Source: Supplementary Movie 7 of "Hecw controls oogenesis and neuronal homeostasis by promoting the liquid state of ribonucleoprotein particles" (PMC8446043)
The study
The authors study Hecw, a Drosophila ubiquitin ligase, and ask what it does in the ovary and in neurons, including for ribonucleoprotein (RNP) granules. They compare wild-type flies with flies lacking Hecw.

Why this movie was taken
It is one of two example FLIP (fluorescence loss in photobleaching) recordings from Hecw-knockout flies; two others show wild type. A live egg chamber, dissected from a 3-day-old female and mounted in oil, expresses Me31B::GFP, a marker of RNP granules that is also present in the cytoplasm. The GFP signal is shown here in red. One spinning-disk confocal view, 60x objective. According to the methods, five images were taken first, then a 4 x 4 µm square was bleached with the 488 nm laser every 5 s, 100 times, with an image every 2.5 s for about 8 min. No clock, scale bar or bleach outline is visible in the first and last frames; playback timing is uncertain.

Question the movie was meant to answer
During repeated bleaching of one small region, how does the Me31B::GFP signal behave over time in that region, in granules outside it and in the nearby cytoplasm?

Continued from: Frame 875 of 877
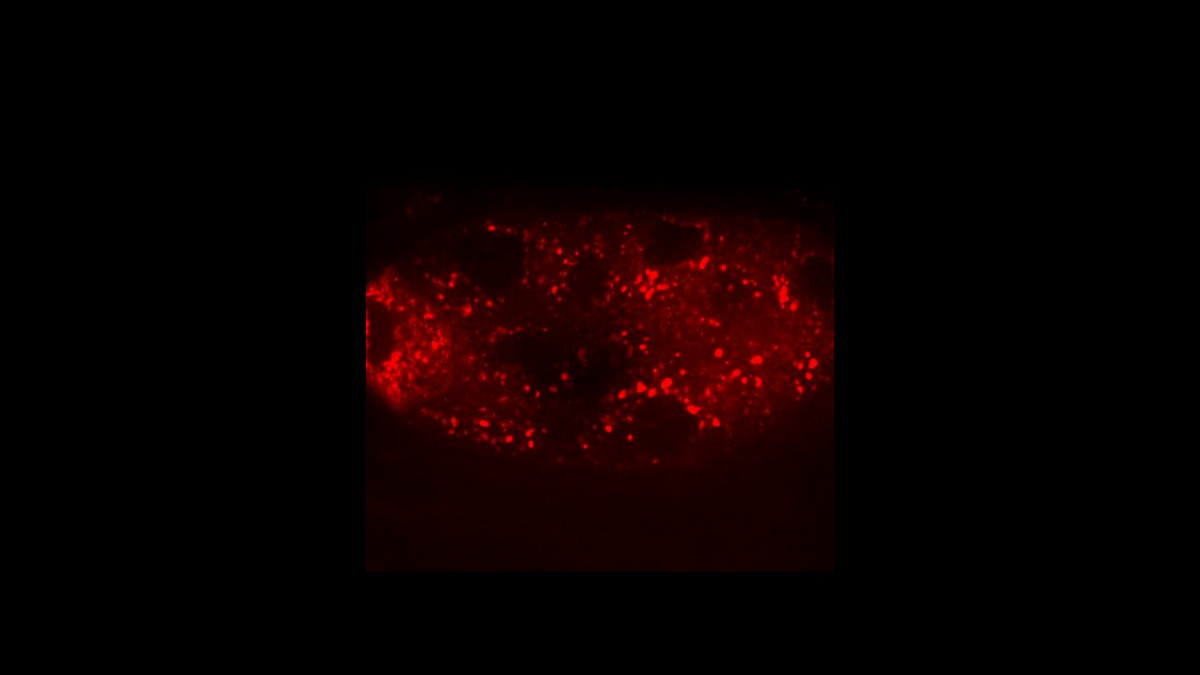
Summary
Nurse cells package repressed mRNAs with Me31B into membraneless granules that sit in a soluble Me31B pool. Repeated bleaching of one spot turns that spot into a sink, so the movie separates mobile Me31B from retained Me31B. The file holds 205 distinct images, matching the five initial plus two hundred bleaching-phase images of the method, so one frame is about 0.58 s and the movie spans about 8.5 min.

At frame 1, granules crowd nuclear rims and the presumed oocyte is densely labelled. At frame 23 (about 13 s), a granule and its smaller neighbours give way to a dark patch that never refills. Nearby cytoplasm drains clearly by frame 169 (about 1.6 min), and its loss is slow after frame 503 (about 4.9 min). Distant cytoplasm does not measurably drain.

Large granules remain bright to frame 875, although the arched body on the nearest nuclear rim becomes separate bodies. A streak at the edge of the sink fades from about frame 281 onward, losing some 85% of its signal but leaving a trace. Throughout, granules shift, cluster and separate. The presumed oocyte reorganises internally but stays bright.

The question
This movie answers it partly. In the bleached region, Me31B::GFP falls by more than half at frame 23, refills only slightly between pulses, and sinks further through frame 875. The nearby cytoplasm dims gradually, as expected if soluble Me31B diffuses into the sink: taking the patch as 4 µm, by the end about two thirds is lost at 6–12 µm from its centre, somewhat under half at 12–21 µm, and nothing clear beyond 30 µm. Granule signal is about halved at 4–12 µm but unchanged at 12–21 µm despite the drained cytoplasm around it, so much of that Me31B probably exchanges slowly. Granules farther away stay bright too, but their surroundings never drained, so they do not test exchange. Display saturation, focus, granule movement and stray laser light limit what can be read as rate.

Whether slow exchange results from losing Hecw is not settled. In the two companion wild-type recordings, granule signal within the same distance of the sink falls by about 85%, but granules there are fewer and the soluble pool drains differently; the other knockout recording falls in between, at about 40%. Wild-type Me31B granules also recover little after whole-granule bleaching in other work, including earlier stages of oogenesis (PMC8555633). Matched stages and single-granule measurements are needed.

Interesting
Granules draw together and separate again: the distant cluster compacts by frame 336, its central lobe meets a neighbour by 405, and that contact pinches by about 489. They may be adhesive, gel-like bodies that touch without mixing. I am moderately confident, since overlap in depth could mimic contact. Photoconverting one granule and following its contacts in 3D would show whether material mixes.

Granules near the sink differ: the streak fades steadily from frame 281, while a compact neighbour on the presumed oocyte side shows little loss until after 615 and then dims partly, with some recovery that points to focus. They may differ in composition, age or size, or in exposure to stray laser light. My confidence is low to moderate. Tracking volumes, combined with single-granule FRAP and mRNA or partner-protein labels, would test this.

Soluble Me31B drains only locally, with a graded edge. The distant cytoplasm was already brighter at the start, and diffusion over distance, nurse-cell membranes and ring canals may each limit loss. One wild-type recording instead shows a sharp edge to the drained zone, as a cell membrane would give. My confidence is moderate. Labelling membranes and ring canals, then bleaching at matched distances within and across cells, would separate these effects, with freely diffusing GFP as a control.

